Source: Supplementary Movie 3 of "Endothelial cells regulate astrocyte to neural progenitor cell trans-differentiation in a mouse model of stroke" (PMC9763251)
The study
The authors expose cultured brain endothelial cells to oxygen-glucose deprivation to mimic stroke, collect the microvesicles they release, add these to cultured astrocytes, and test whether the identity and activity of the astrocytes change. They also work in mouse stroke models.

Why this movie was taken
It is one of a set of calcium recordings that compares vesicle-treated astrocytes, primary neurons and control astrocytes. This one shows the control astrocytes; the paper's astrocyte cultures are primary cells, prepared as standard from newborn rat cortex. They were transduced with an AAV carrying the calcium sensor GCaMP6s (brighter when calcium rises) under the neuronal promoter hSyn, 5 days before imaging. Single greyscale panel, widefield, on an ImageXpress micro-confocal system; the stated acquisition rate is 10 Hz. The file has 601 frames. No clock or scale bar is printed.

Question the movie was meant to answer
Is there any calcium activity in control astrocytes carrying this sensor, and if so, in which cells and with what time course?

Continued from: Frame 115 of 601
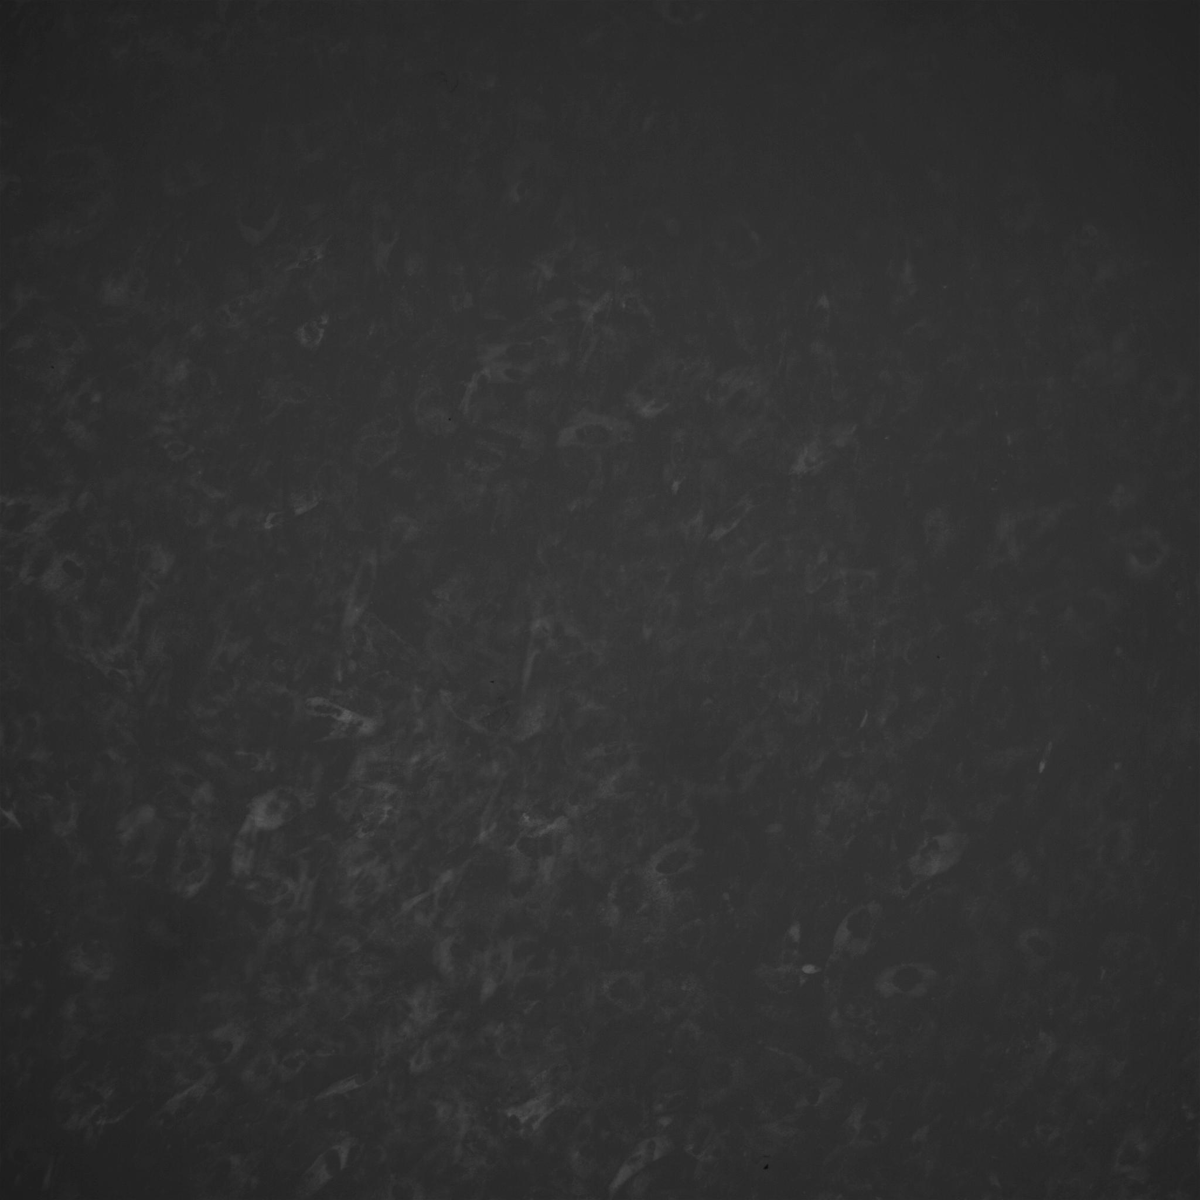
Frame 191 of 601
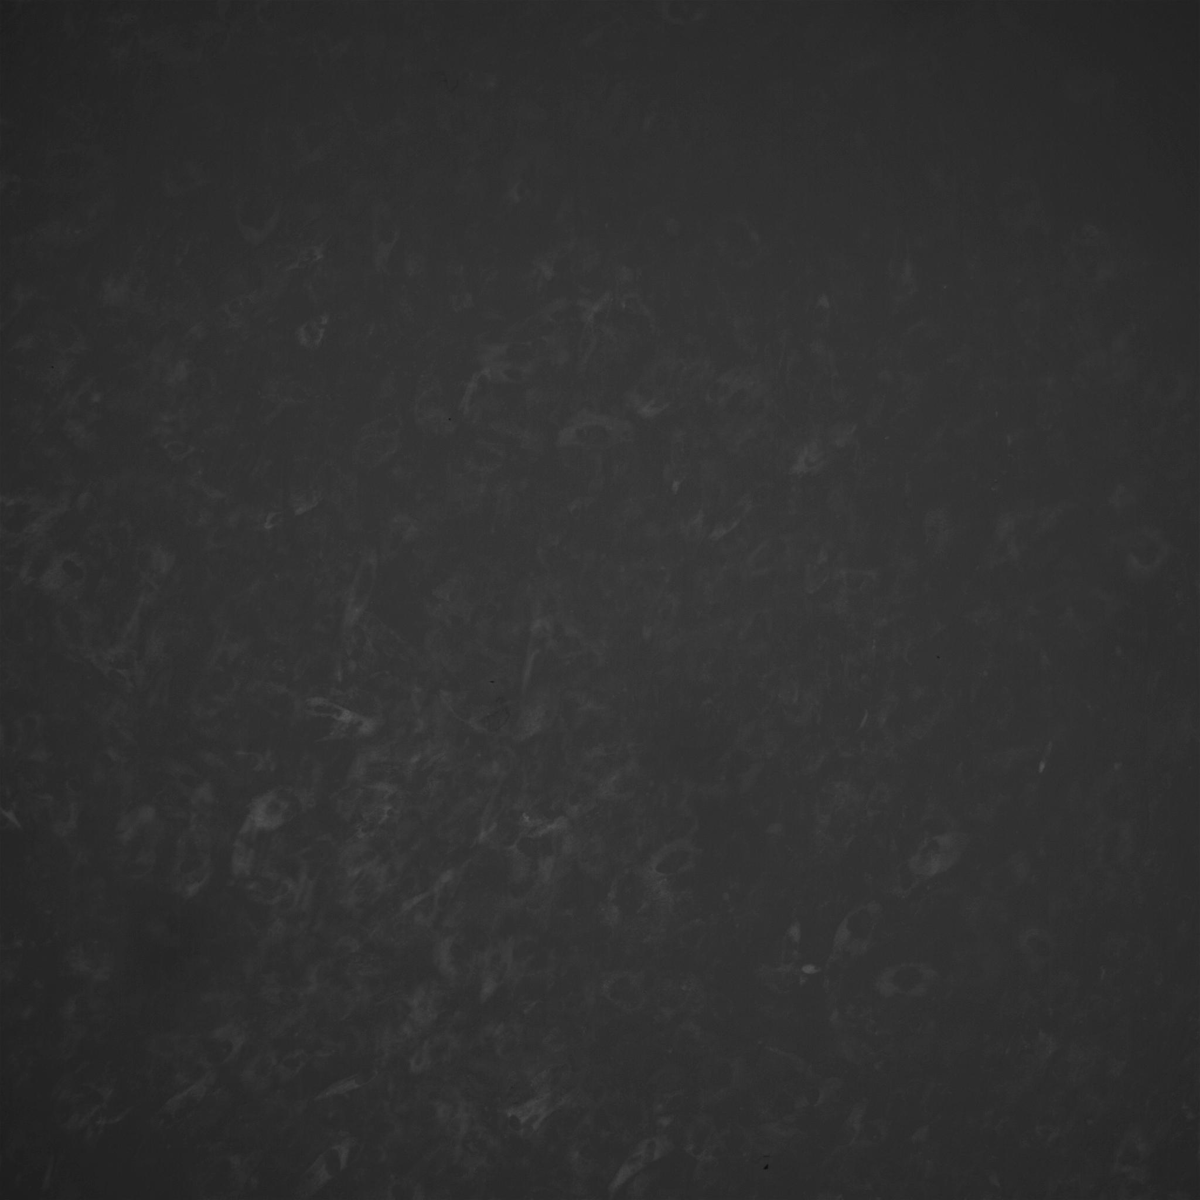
The astrocytes show no calcium rise. No soma, process or patch of neighbours brightens and recovers in this interval, and the ring-shaped and spindle-shaped cells of the crowded region lose glow gradually, without steps or reversals. Less than half of their starting contrast remains.

The silence is only as informative as the sensor is abundant. When the authors put GCaMP6s into control astrocytes under a ubiquitous promoter, similar granular ring-shaped glow was present and faded at a similar rate, while calcium rises lit whole flat cell bodies that had been faint or invisible before. The rings seen here may therefore be largely autofluorescence, with too little sensor from hSyn to report ordinary IP3-driven rises. No stimulus here proves that the sensor responds.

The small speck keeps gliding steadily to the crescent-shaped cell while it fades like its surroundings, so it still reads as a moving body.

Roughly 10 to 19 seconds have probably passed since the start. Frequent neuron-like bursting in sensor-bearing cells is now unlikely, while astrocyte signals remain possible in cells that hold too little sensor to show them.

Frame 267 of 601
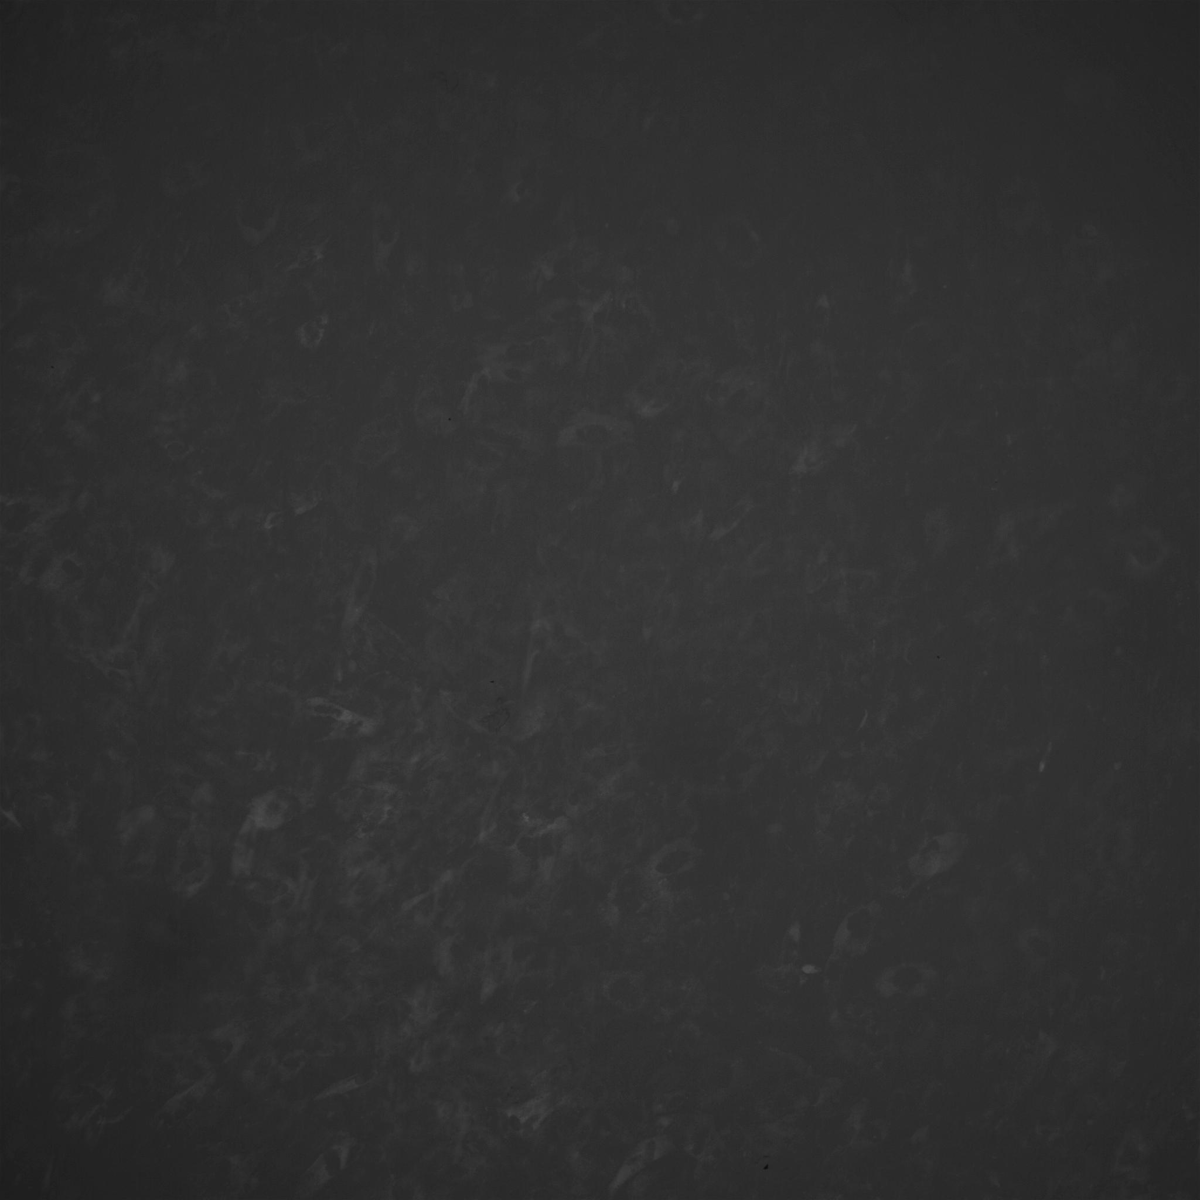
The astrocytes show no calcium rise. No soma, process or group of neighbours brightens and recovers, and the ring-shaped and spindle-shaped cells of the crowded region keep their rank while fading a little further, to under two-fifths of their starting contrast. The small intense body dims with them rather than flashing, so it still gives no sign of a firing neuron.

The cells also hold their outlines, with no visible rounding, blebbing or retraction. Injured astrocytes often lose control of calcium and swell or round up, so there is no sign of a layer damaged by the light, although early stress could be invisible here. The travelling speck crosses the edge of the crescent-shaped cell without slowing, and that cell does not brighten as it passes.

Roughly 13 to 27 seconds have probably passed since the start. Astrocyte rises lasting several seconds now look infrequent among any cells that carry enough sensor, but the continuing loss of signal, probably bleaching, makes small late rises harder to detect.

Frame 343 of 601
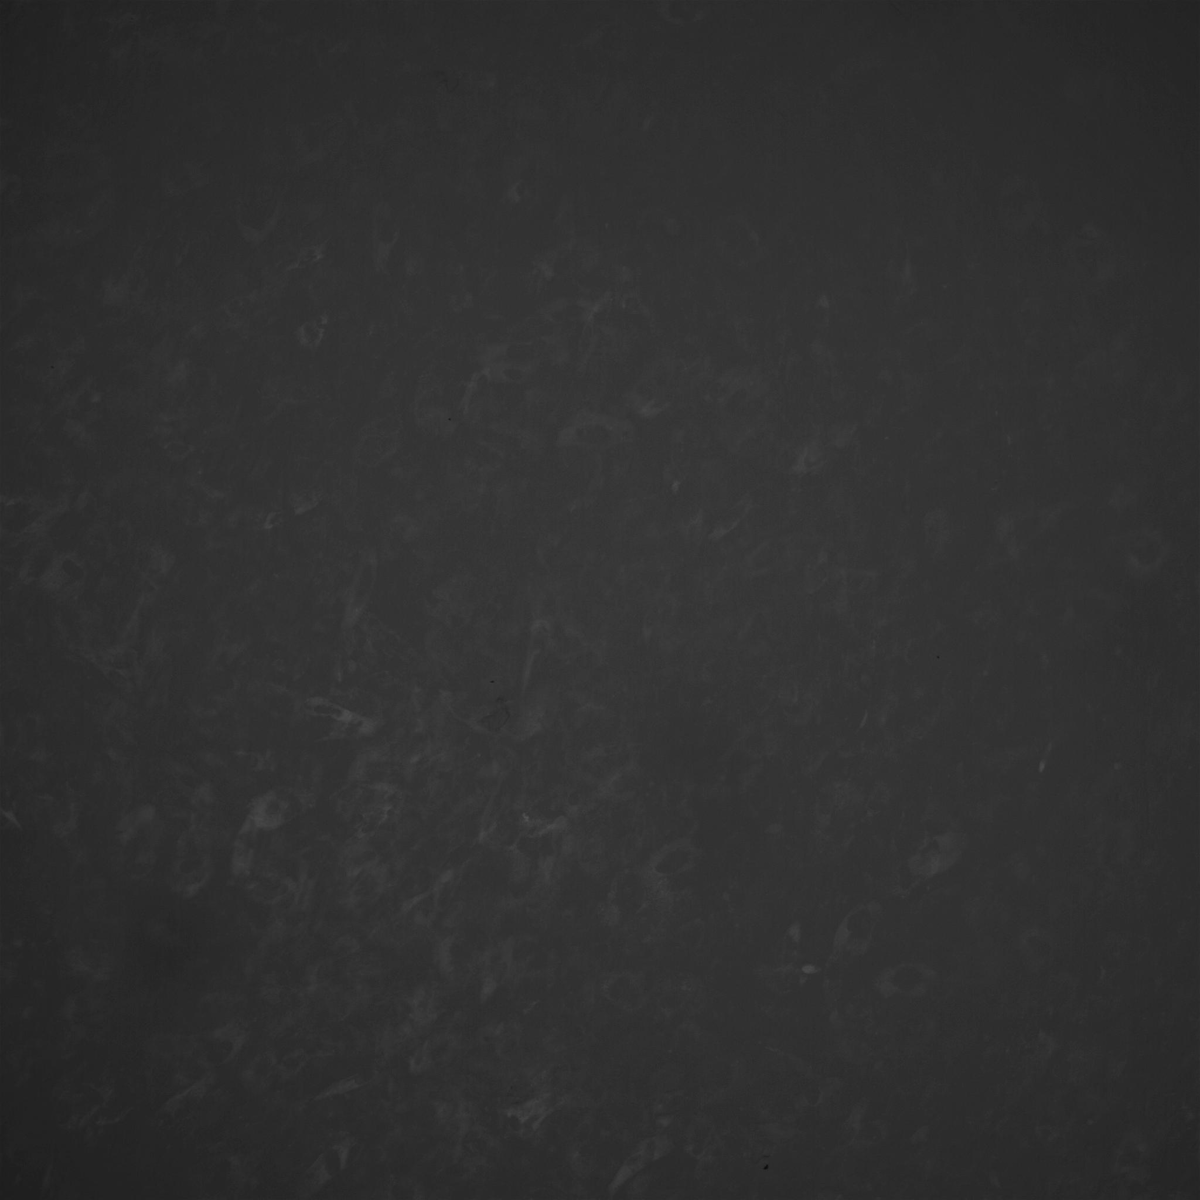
The astrocytes show no calcium rise. No soma, process or group of neighbours brightens and recovers, and the brightest cells of the crowded region, ring-shaped and spindle-shaped alike, only lose a little more glow while keeping their shapes and rank. No neighbour follows another either, so nothing suggests calcium or ATP signals spreading through the layer.

About a third of the starting contrast remains. Fine granules and whole cells have faded by the same fraction, whereas a drift out of focus would have blurred the granules first, so bleaching is the better explanation. It requires no change in calcium. The travelling speck has moved into the dark gap beyond the crescent-shaped cell, which makes transport inside that one cell unlikely; a particle or fragment on the surface, or a vesicle in a thin overlying process, remains possible.

Roughly 17 to 34 seconds have probably passed since the start. Such quiet is compatible with little spontaneous receptor-driven IP3 signalling in these unstimulated cells, but equally with cells that hold too little sensor to report it.

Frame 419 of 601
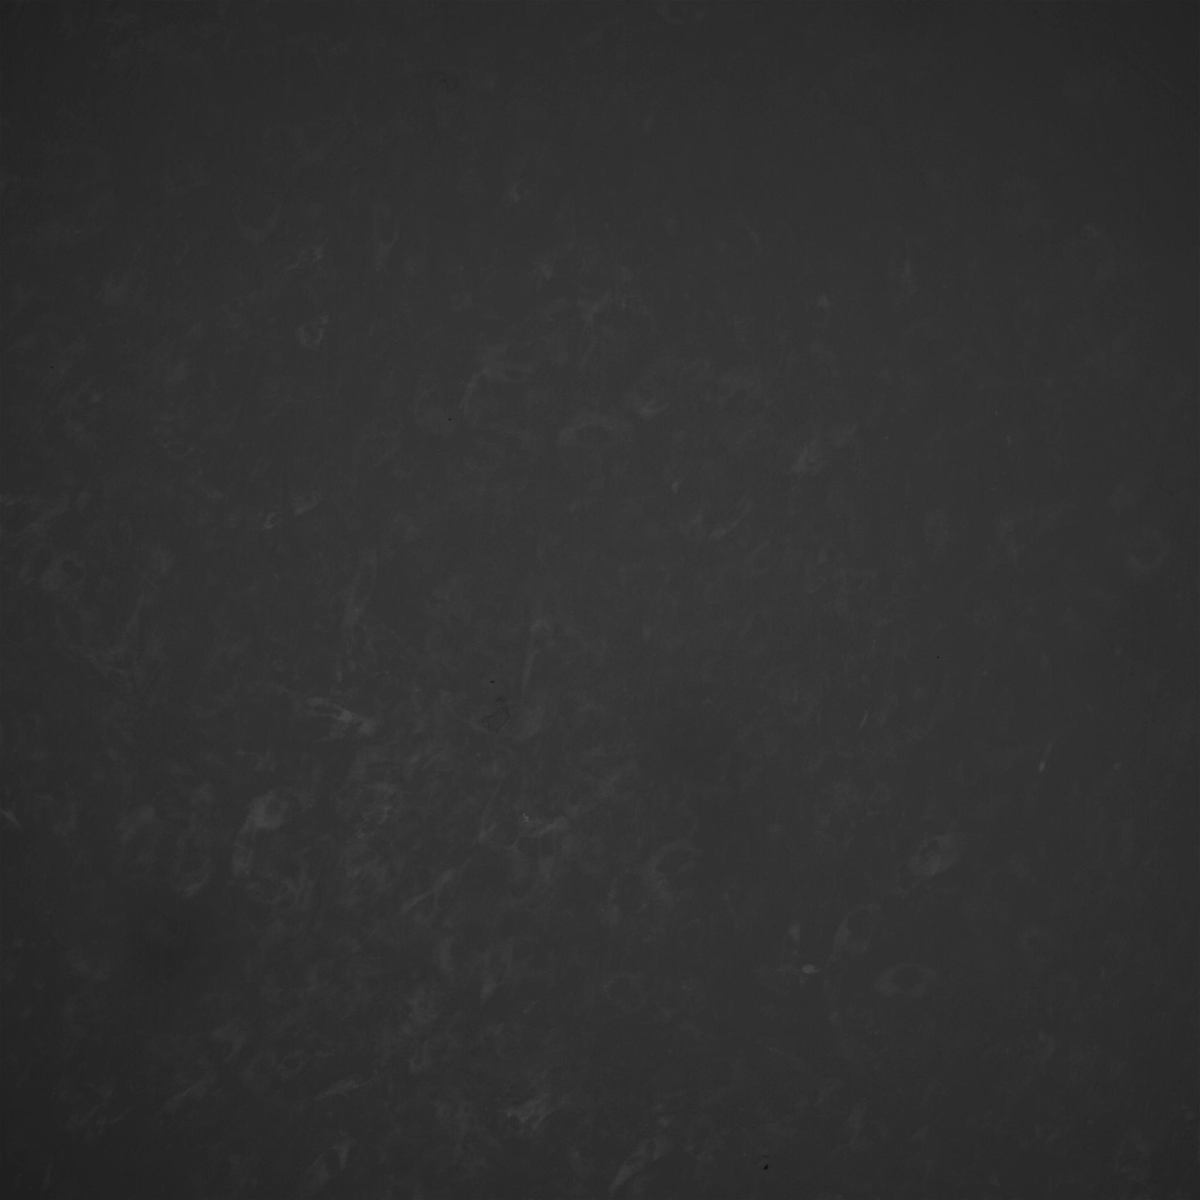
The astrocytes show no calcium rise. No soma, process or group of neighbours brightens and recovers, and the ring-shaped and spindle-shaped cells of the crowded region only fade slightly further, in step with fainter cells and the small intense body. Bleaching remains the likeliest cause.

In other work, astrocytes hold a strongly negative membrane potential through abundant potassium channels and do not fire action potentials, so their voltage-gated calcium entry stays low. The quiet here fits that physiology, but calcium imaging does not measure voltage, and poor sensor loading would look much the same.

The brightness of the better-defined cells follows a smooth decline throughout, closely enough that a rise of about a tenth of a cell's own glow lasting a few seconds should have shown. Roughly 21 to 42 seconds have probably passed since the start, so such rises are absent from the visible cells so far, provided their glow contains working sensor.

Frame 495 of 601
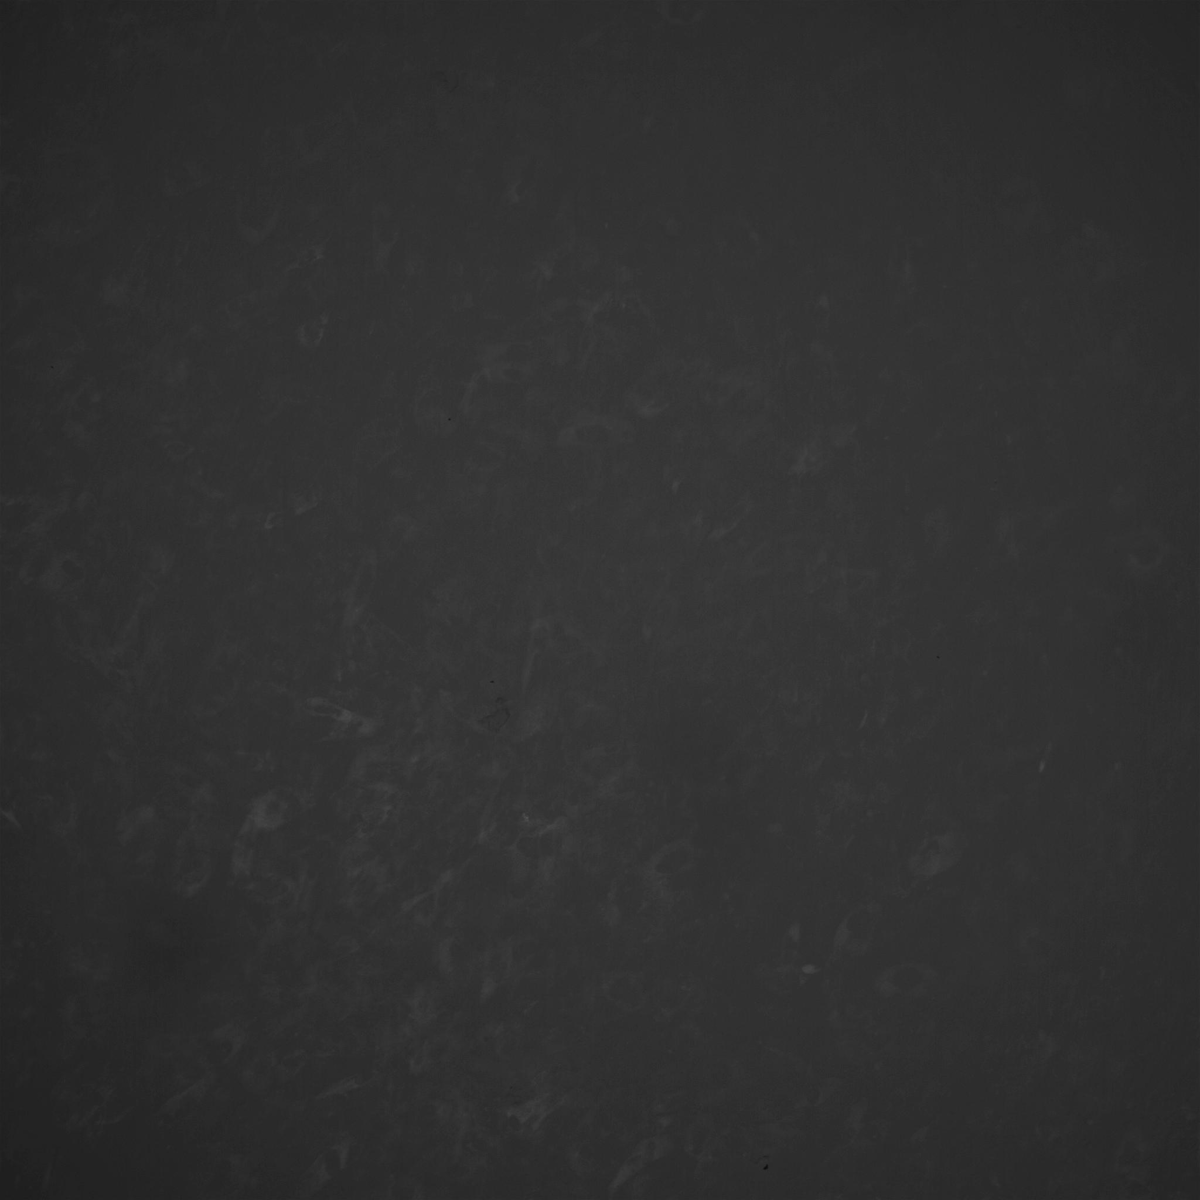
The astrocytes show no calcium rise. The ring-shaped and spindle-shaped cells of the crowded region keep their shapes and rank while fading slightly, to little more than a quarter of their starting contrast, and no soma, process or group of neighbours shows a rise that builds and decays. The small intense body does not flash either. Bleaching still explains the shared loss best.

GCaMP6s is known to bind calcium cooperatively, with half-saturation near 150 nM, while resting calcium in astrocytes is usually put at roughly 50–100 nM. Any sensor in these cells is therefore probably calcium-poor and dim, with ample room to brighten if IP3 opened the endoplasmic reticulum stores. A dim resting sensor also makes it harder to attribute the visible resting glow to GCaMP6s, and if it is mostly autofluorescence even a large release could leave little mark.

Roughly 25 to 50 seconds have probably passed since the start. The longer quiet adds a little weight against frequent spontaneous signalling in sensor-bearing cells, but rare astrocyte rises, or rises in cells without sensor, remain possible.

